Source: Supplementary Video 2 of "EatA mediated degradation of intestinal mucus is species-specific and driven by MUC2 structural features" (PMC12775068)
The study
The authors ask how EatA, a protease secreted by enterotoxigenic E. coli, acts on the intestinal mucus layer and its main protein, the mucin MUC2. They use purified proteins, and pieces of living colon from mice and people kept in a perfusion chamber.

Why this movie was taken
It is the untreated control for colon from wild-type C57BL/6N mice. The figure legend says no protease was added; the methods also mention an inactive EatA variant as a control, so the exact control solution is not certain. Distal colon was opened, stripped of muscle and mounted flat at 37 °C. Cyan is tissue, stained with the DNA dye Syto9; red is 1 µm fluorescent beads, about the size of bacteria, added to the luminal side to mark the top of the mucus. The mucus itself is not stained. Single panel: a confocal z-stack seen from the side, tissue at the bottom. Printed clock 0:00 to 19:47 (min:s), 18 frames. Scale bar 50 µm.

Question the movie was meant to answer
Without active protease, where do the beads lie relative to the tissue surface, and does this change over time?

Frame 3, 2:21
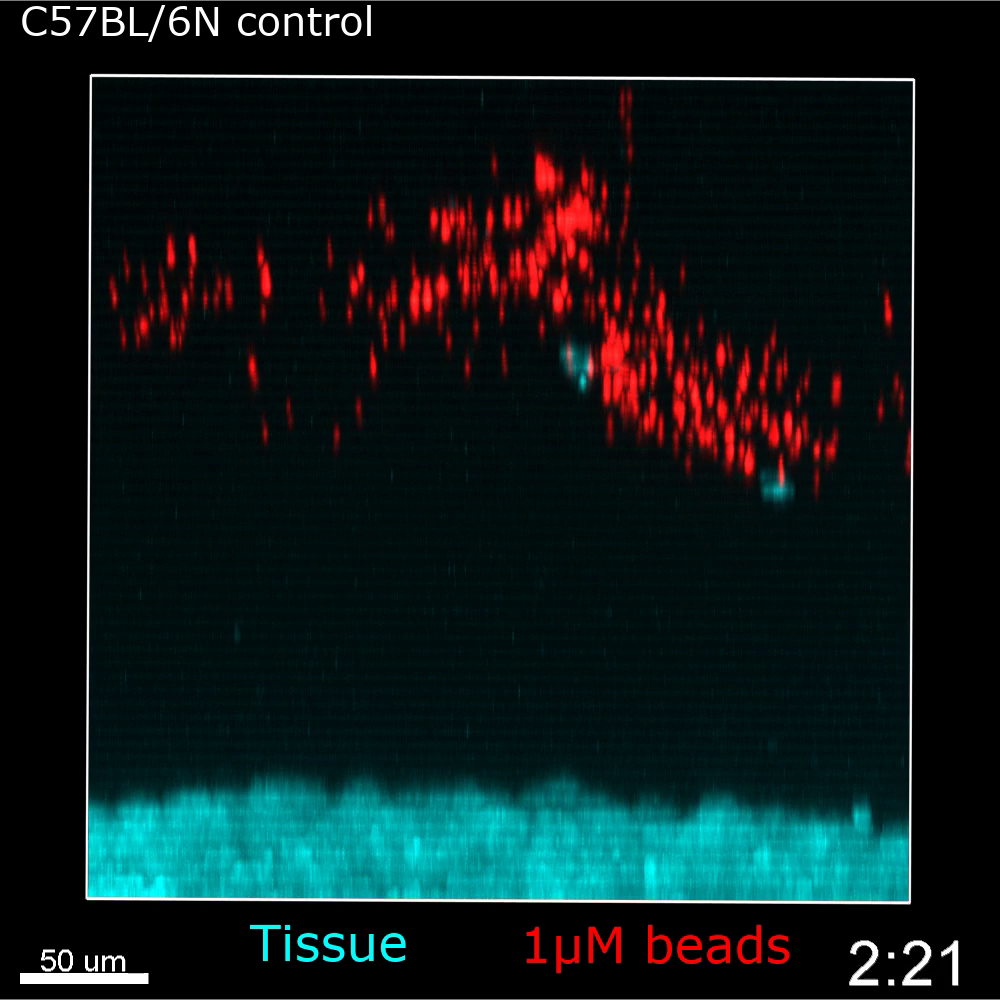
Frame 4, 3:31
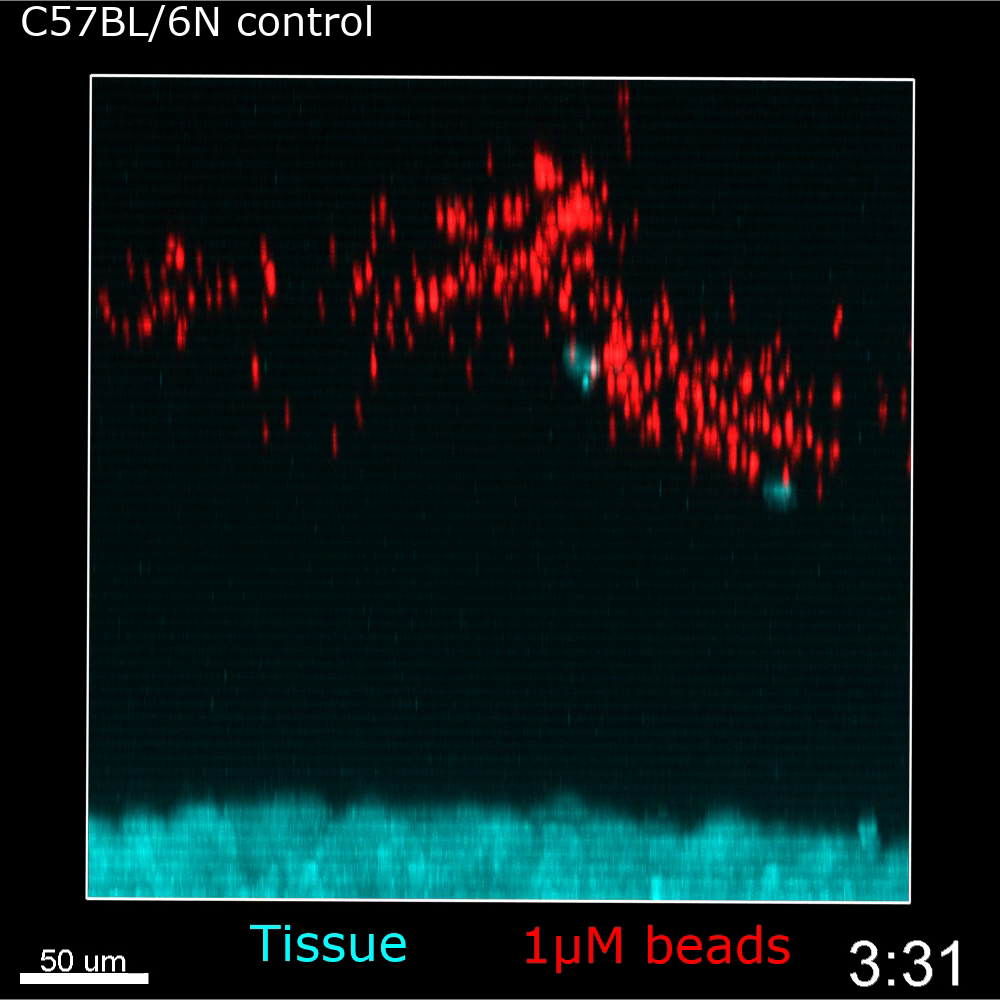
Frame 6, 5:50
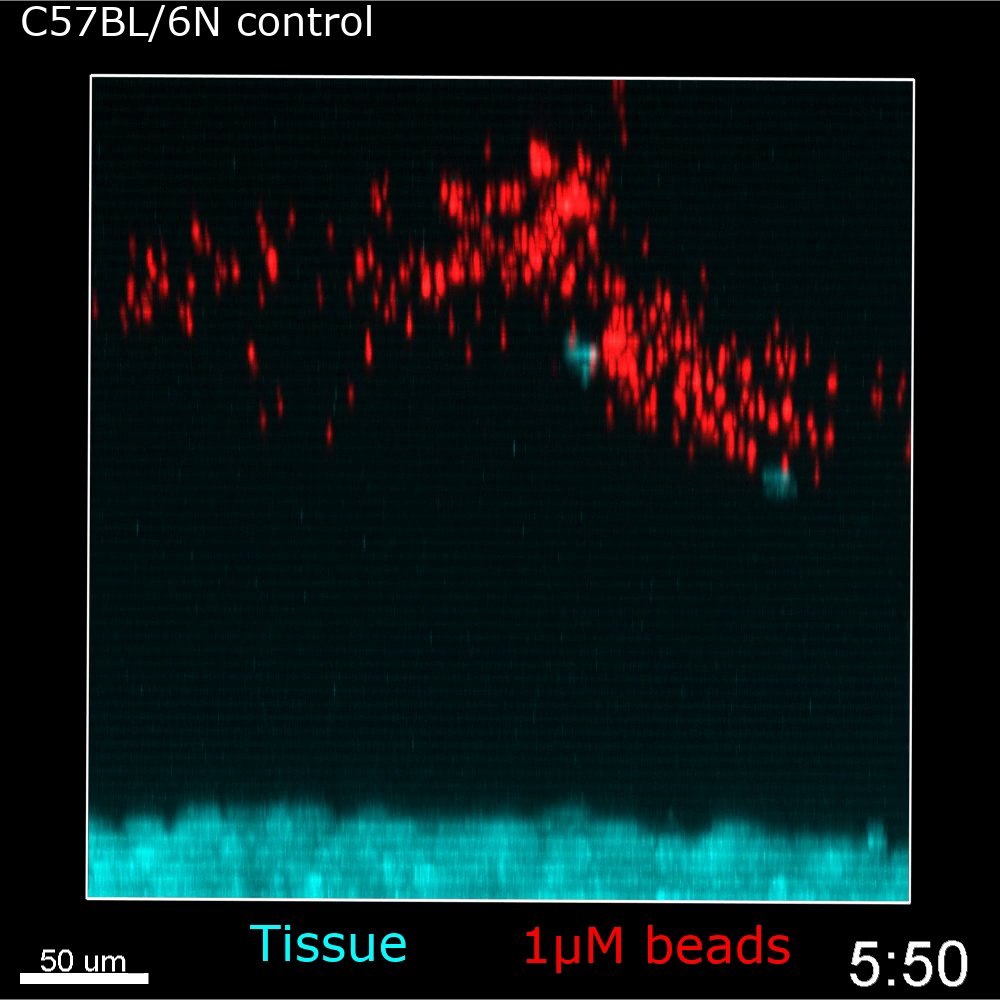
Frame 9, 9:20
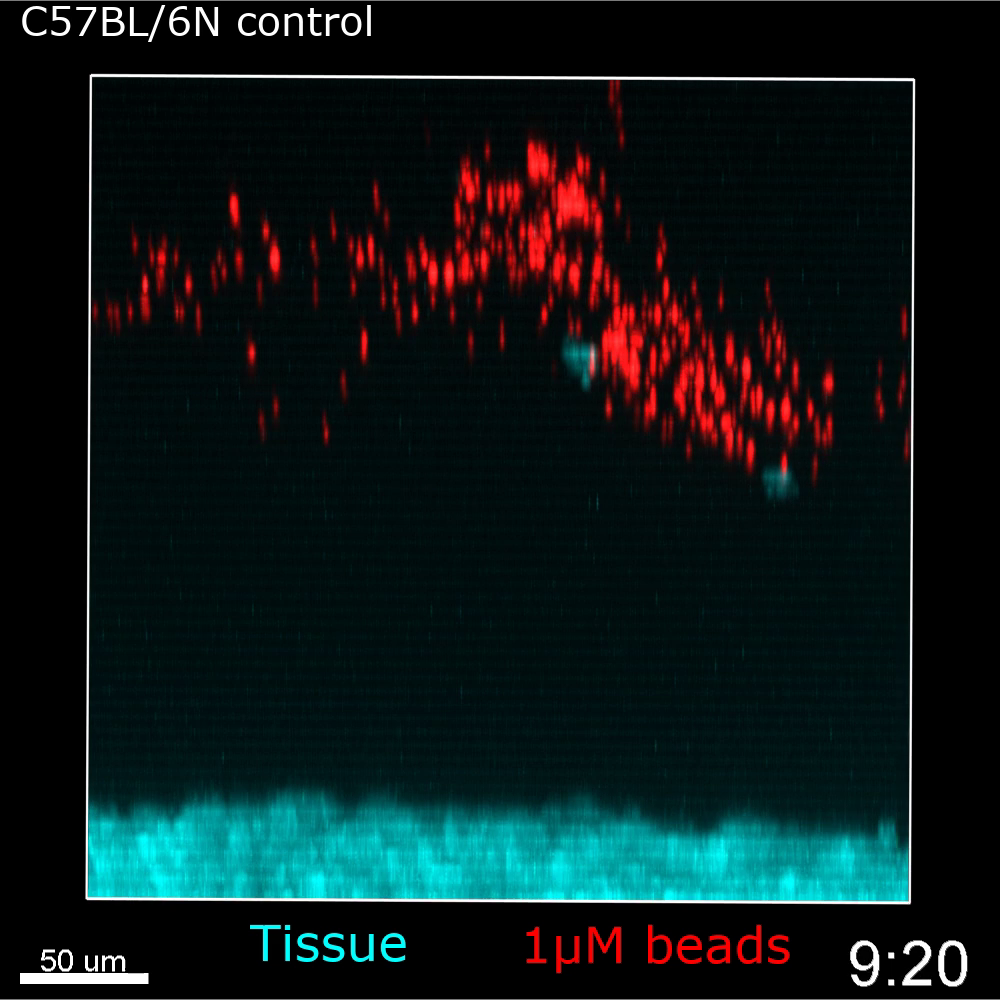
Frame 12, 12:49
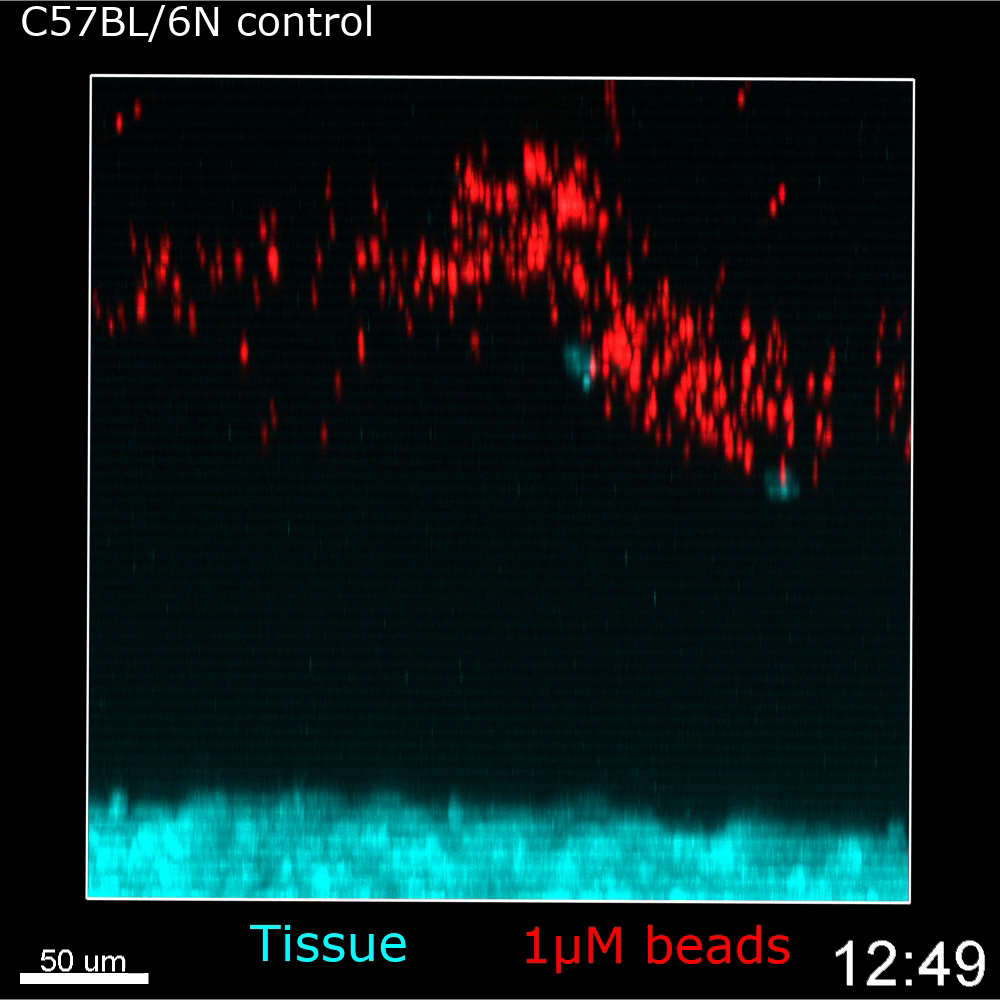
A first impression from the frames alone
The gel shears slowly and progressively with height, in opposite directions above and below the shed bodies. Seen in frames: after 2:21 the epithelial surface creeps about 8 to 12 µm one way and the shed bodies stay within about 1 to 2 µm. The central bead peak and the column above it creep roughly 10 µm the opposite way, fairly steadily, to 19:47. The notes recorded only the tissue moving under a still gel. The sideways shift per unit height looks similar below and above the shed bodies (about 9 to 10 µm over 120 to 130 µm each), as expected for distributed shear of one connected gel. This makes slip confined to the tissue interface less likely, though the clear layer has no tracers. Rigid rotation would tilt the epithelium by tens of µm across the field, which is not seen; uniform stage drift cannot move layers in opposite directions. Inference: residual stress after mounting, or weak luminal flow pulling on the gel while the tissue relaxes.

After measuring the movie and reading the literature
Mucus and tissue drift apart sideways, patchily
In one specimen, over 17 minutes, the gut surface slid about 5 to 16 micrometres one way while the highest beads on the mucus slid about 7 to 10 micrometres the other way, but the beads between moved in patches and not in an orderly slope with height, so simple shear of one sheet is not supported and the cause is untested.

What cannot be settled comes first: this is one specimen in one side projection, the clear mucus has no tracers, and rotation in depth cannot be tested without the 3D stack. The cause is untested.

Within those limits, the layers do creep sideways relative to one another. From 2:21 to 19:47, 18 of 19 tissue patches move right by 8-16 µm, two of two shed bodies move only +0.7 and +2.4 µm, the bead peak moves left 5.5-7 µm and the column above it about 10 µm. The tissue value on the left is uncertain: other measures give 1-5 µm. The drawn box is fixed. The first reader's end points are roughly right, with the peak moving less than stated.

The reading as orderly shear of one gel is not supported. With such shear, beads at one height should move alike and shift should change steadily with height. The tracker returned an imposed shear almost exactly (R2 0.99). In the real beads, height explains 0, 27 and 4% of the variation in three intervals. In the cleanest interval far-left beads move 6.5 µm left while centre beads at the same height move about 1 µm; earlier, the left side shows the gradient reversed. The time courses differ too: tissue slows by more than half, the column does not. Some evidence runs the other way: one part of the field does show shift falling with depth, and five single-bead tracks gave a positive slope. Frames 1-3 show a common drift of about 6 µm, so which layer is 'still' is arbitrary.

My best account, about even odds, is relaxing tissue under a loose, uneven gel. Against it, tissue creep continues after the vertical fall has ended. Luminal flow and rotation in depth remain open. Some bead-tissue difference appears in the two other movies that could be measured, on few and partly weak tracks.

The paper analyses only bead height. The nearest paper opened, PMC4498832, uses the same assay in z only; the sideways displacement is all that is left as new. Supplementary Fig. S3 images could not be viewed.

A separate point may matter more to readers: the stills labelled '+EatA' in Fig. 4A look like this 'control' movie, while the times in the control plot fit the '+EatA' movie. Labels seem swapped somewhere. The paper reports no effect in wild-type mice either way, so its conclusion need not change, but this movie's treatment should not be assumed.

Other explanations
1) Uniform distributed shear of one connected gel (the first reader's): about 8%. For: end-to-end shifts below and above the bodies are similar per unit height, and in the column of view at x 200-240 µm shift in frames 9-18 does fall from -4.4 to about -1 with depth. Against: R2 0.00-0.27 versus 0.99 in the control, opposite gradients on the left, different time courses. Not excluded for the tracer-free clear layer alone.
2) Yaw or other 3D rotation seen through a depth projection: about 20%. For: gives patchy shifts at equal height. Against: tissue patches nearly all move the same way (18 of 19). Decisive test, the 3D stack, not available.
3) Rotation in the image plane: about 2%. Surface slope 0.034 to 0.054, about 1.2 degrees clockwise, the wrong sign.
4) Uniform stage drift: fits frames 1-3, not the later relative motion.
5) Height-dependent optical or scan shift: about 5%; does not predict different shifts at one height.
6) Luminal flow pulling the upper beads: about 15%; fits the steady column rate, but no flow was measured. The column is not simply the drifting-bead streak the authors describe for Video 3, as it keeps its shape for 20 min.

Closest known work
Nearest opened: PMC4498832: same explant and 1 µm bead assay in mouse distal colon; clear layer below beads; mucus grows about 1.9-2.4 µm/min in the chamber. Same: preparation and slow movement of the mucus top. Differs: z only, penetrability at one time. What is left as new: only the sideways bead-tissue displacement, in one specimen, cause unknown.
PMC7925071 (opened): 3D tracking of 1 µm beads in bacterial biofilms, mostly diffusive, no flow. Differs: biofilm, no tissue reference.
PMC8441543 (abstract only): depth-resolved sideways displacement in fluids and bronchial mucus under imposed shear. Differs: instrument, airway mucus.
PMC2923597 (abstract only): attached inner colon mucus; no displacement.
No colon-explant paper measuring sideways displacement against height was found in seven searches of titles and abstracts.

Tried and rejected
Strict single-bead tracking: only 5 tracks over frames 3-18 and 14 over 9-18, too few; the 5 tracks did give a positive height slope (0.045 per µm), in favour of shear, the 14 did not (0.007 ± 0.011). First block-tracking run was looser and crashed part way; replaced. Direct templates fail for left beads and late tissue, so chained tracking with return check was used. Surface-outline correlation against frame 3 falls to 0.15 late, not used there. In-plane rotation and a moving rendering camera rejected. Video 1 left and right bead shifts of about 20 µm and Video 4 left and right beads rejected as mistracks (r as low as 0.3 or return errors of 6 to 32 µm).

